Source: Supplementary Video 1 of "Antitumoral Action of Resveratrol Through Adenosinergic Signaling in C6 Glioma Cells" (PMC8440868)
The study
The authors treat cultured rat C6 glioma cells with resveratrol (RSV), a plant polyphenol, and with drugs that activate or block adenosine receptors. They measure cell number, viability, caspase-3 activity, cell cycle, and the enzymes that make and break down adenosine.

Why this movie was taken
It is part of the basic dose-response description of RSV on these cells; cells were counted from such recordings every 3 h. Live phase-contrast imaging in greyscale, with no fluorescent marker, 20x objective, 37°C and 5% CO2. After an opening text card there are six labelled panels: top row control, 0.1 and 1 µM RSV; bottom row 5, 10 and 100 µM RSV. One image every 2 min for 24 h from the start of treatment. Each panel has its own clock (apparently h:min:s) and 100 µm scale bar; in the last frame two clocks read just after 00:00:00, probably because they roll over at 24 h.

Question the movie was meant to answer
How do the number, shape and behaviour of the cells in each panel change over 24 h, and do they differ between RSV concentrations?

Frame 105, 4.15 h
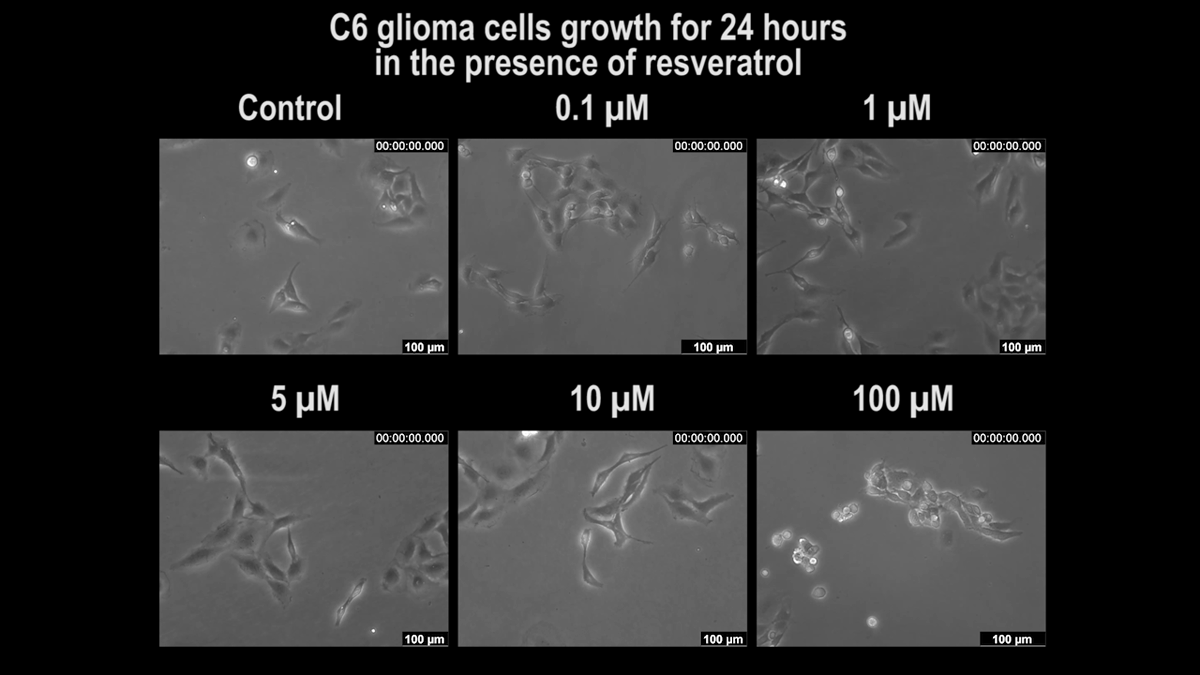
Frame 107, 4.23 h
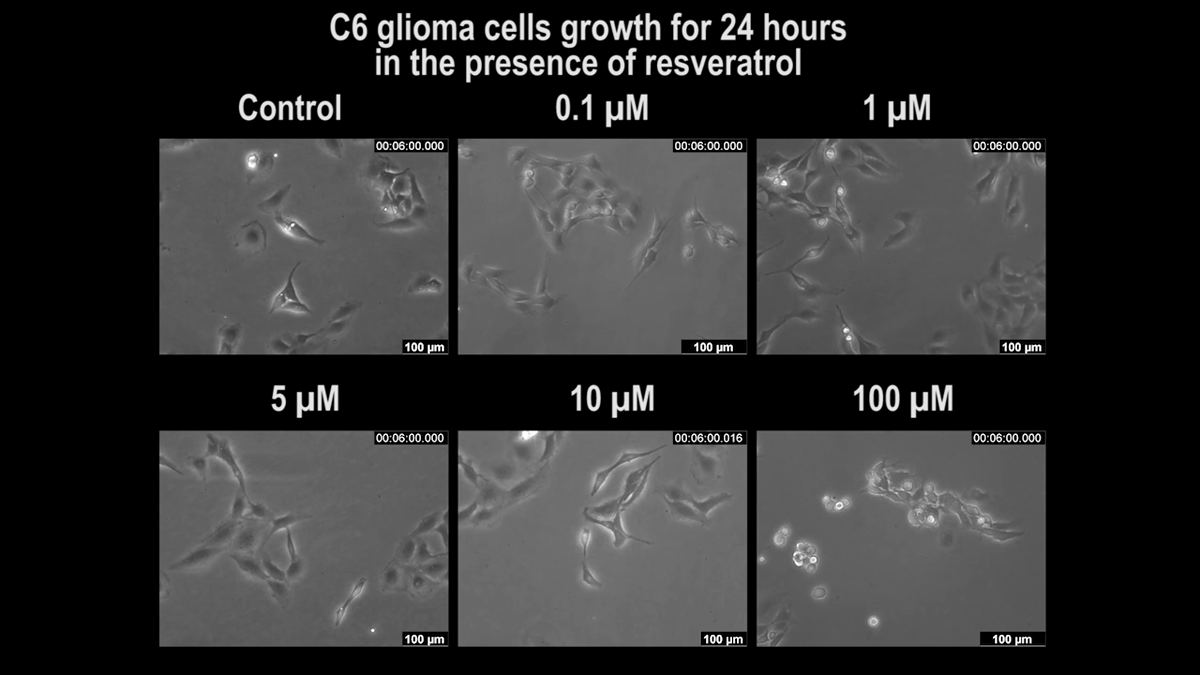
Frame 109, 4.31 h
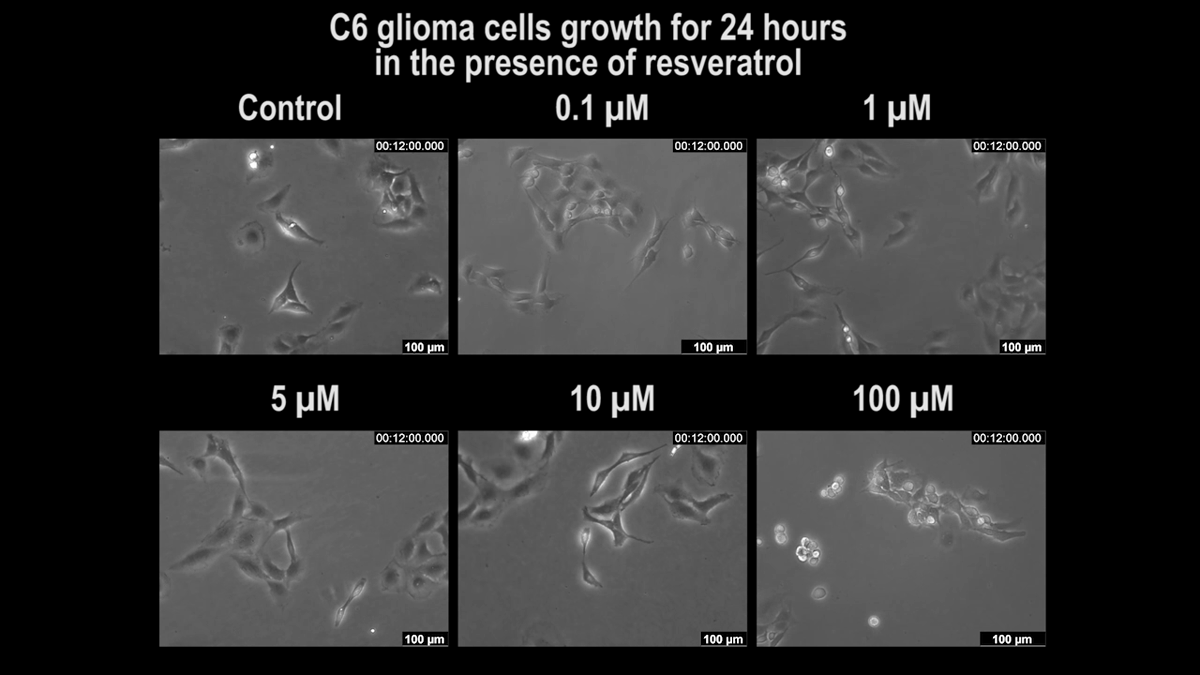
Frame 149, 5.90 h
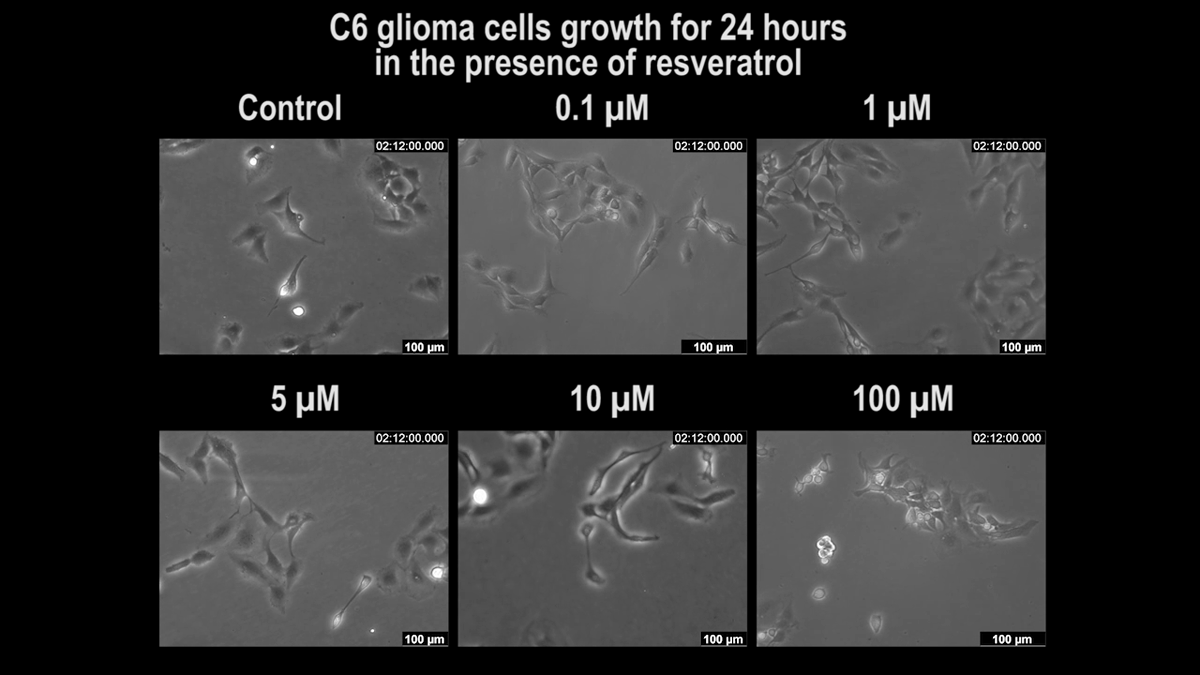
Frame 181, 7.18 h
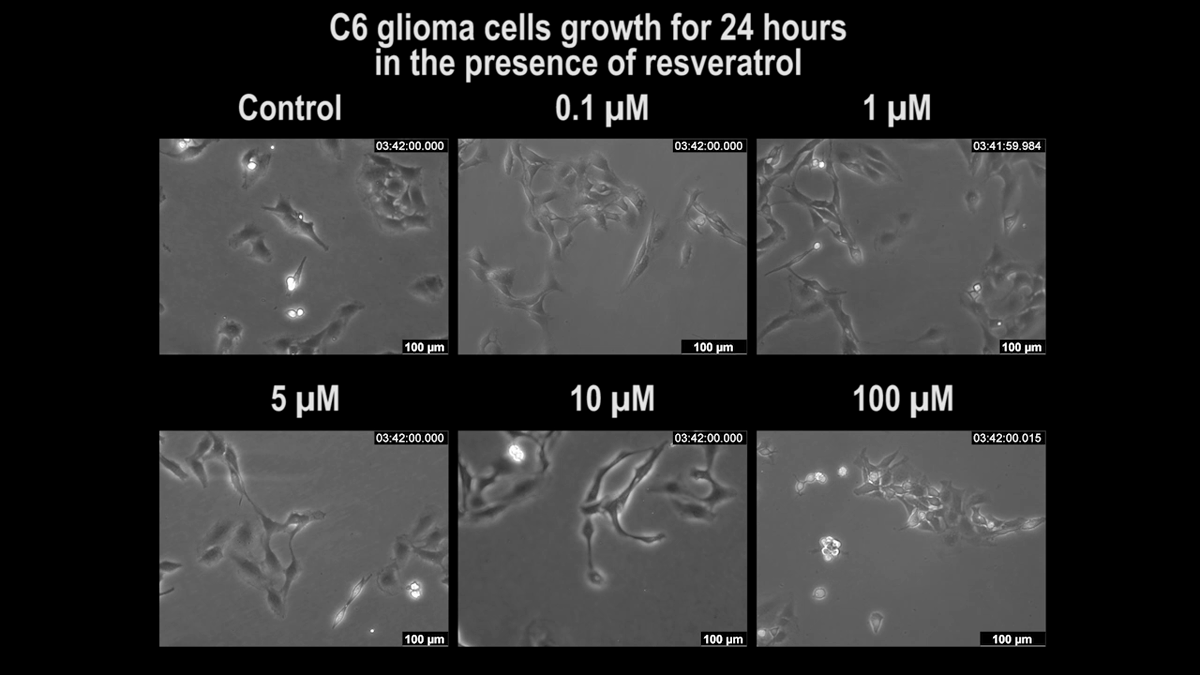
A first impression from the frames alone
Cells at 100 µM improve their attachment for hours before rounding, so the effect is biphasic. Seen: the compact clump becomes angular and joined by processes by 5:43 to 7:37, then edge and strand cells round from about 10 to 12 h, leaving a beaded strand and a mostly round population by 17:37. The later framing is comparable. Inference: a delayed process such as accumulated damage, loss of short-lived proteins, altered redox state or failed passage through mitosis fits better than immediate toxicity. The early improvement may only be post-plating attachment.

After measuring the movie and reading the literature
Drifting cells attach, then round under high resveratrol
In the single field given the highest resveratrol dose, several cells were still unattached when recording began, settled and flattened for hours, and then most rounded up one by one over the rest of the day, so the early improvement looks like ordinary attachment and not a drug effect.

The test that matters most cannot be run: there is no vehicle field whose cells also begin unattached, and only one 100 µM field. With that limit, the first reader's sequence is real in the pixels, but its early half has a simple explanation.

At time zero the 100 µM field holds seven traceable units. A small chain and a pair drift more than 50 px during the first half hour while the large cluster's core and two single cells stay within 2 px. They were unattached. The chain stops and spreads at two to three hours; the pair leaves the field. A single cell begins as a ball, nearly doubles its outline by five hours (209 to about 400 px), collapses near six hours and stays round for seventeen more. The large cluster, already attached, gains 43% in covered area by seven hours and returns to its start by twenty-one. Scored by eye, three of seven units show the full sequence, two show part, one does not, and one is lost.

Rounding is asynchronous, not a 10-12 h wave. It starts before four hours and continues past fourteen. Late persistence is strongest here: 17 long-lived bright blobs remain at the end, against none to two in each other panel, though these are uncurated and depend on contrast.

Several findings go against a clean delayed-death story. One rounded cell grows processes again. The lower-left patch and part of the cluster remain spread at 24 h. Lone cells at 0.1 µM round at seven to nine hours too. The stage was moved and the recording paused just before the single cell collapsed. The paper's fixed 100 µM cells look flat, perhaps because washing removed loose cells, which is inference. Most important, this field differs from all others at time zero, so dose and starting state are confounded.

I therefore keep a narrow claim: in this field some cells could attach and spread in 100 µM resveratrol before rounding. That argues against immediate loss of adhesion in those cells. Improvement caused by the drug is not shown. Delayed toxicity is compatible with the paper's viability loss and caspase-3 rise. Failed mitosis is unlikely as the main route because the paper finds more G1 and fewer G2/M cells. Peroxide, redox and protein-loss ideas are untested.

The paper reports growth and viability but no shape time course in the text and figures examined. The nearest paper, on MAZ51 in C6 cells, already shows reversible rounding with another drug. What is left is a modest live description.

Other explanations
1. Recovery from acute drug- or handling-induced retraction, then delayed toxicity, about 10%: for, cluster gains area although attached, and XTT is already lower at 3 h (Fig 1A); against, some units were simply unattached; no pre-treatment frame. 2. Resveratrol promotes early process outgrowth, about 7%: for, two long opposed processes from the clump; against, no matched vehicle clump and other panels show similar processes. 3. Failed mitosis as main cause, about 3%: for, cell A rounds within about 0.5 h and does not divide; against, the paper finds more G1 and fewer G2/M cells at 24 h (Fig 4), though in other cultures. 4. Disturbance by the 5:30-5:43 stage move: cell A rounds 15-30 min later, so 1 of the 3 full cases has contaminated timing; the other two units have rounding before (3.7 h) or long after. 5. Poor culture or fragility of lone cells irrespective of dose: cannot be excluded for this field, which differs at 0 h from all five others; isolated 0.1 µM cells round too. Dose and starting state are fully confounded here. 6. Peroxide from resveratrol in medium: untested. 7. Framing or focus only: excluded by direct tracking.

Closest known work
Nearest: PMC4182637 (opened): MAZ51 rounds C6 cells within 1 h, nearly all by 24 h, reversibly, with G2/M block. Same cell line and end shape, and reversibility; different drug, no early spreading, different cycle phase. PMC8440868 (opened): same movie; reports growth and viability, not shape. PMC3113895 (opened): 30 µM resveratrol leaves glioma morphology unchanged at 48 h; rounding and loss of adhesion with autophagy blocked are called apoptotic. PMC2717978 (opened): 150 µM resveratrol, U251, delayed apoptosis and autophagy; no live shape. PMC5536011 (opened): cites no LDH release in C6 at 100 µM but release at 250 µM; 'biphasic' there means dose, not time. PMC3654976 (opened): 100 µM for 1 h leaves C6 mitochondrial potential unchanged. PMC6262276 (opened): effects on growth and peroxide depend on oxygen and glucose. Left as new: only the live, asynchronous rounding times in one 100 µM field and one re-extension.

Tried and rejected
Whole-panel texture area: disturbed by the displaced field and noise; replaced by a fixed region with three thresholds. Raw bright-blob counts: catch mitoses; replaced by persistence tracks, themselves only a rough between-panel measure. Control ring as vehicle match: broadens modestly and never rounds, but already flat at 0 h, so not a matched control. Rounding as a wave at 10-12 h: rejected. Drug-improved attachment: weakened by drifting units at time 0. Searches for resveratrol with live rounding and with spreading then detachment found no match.

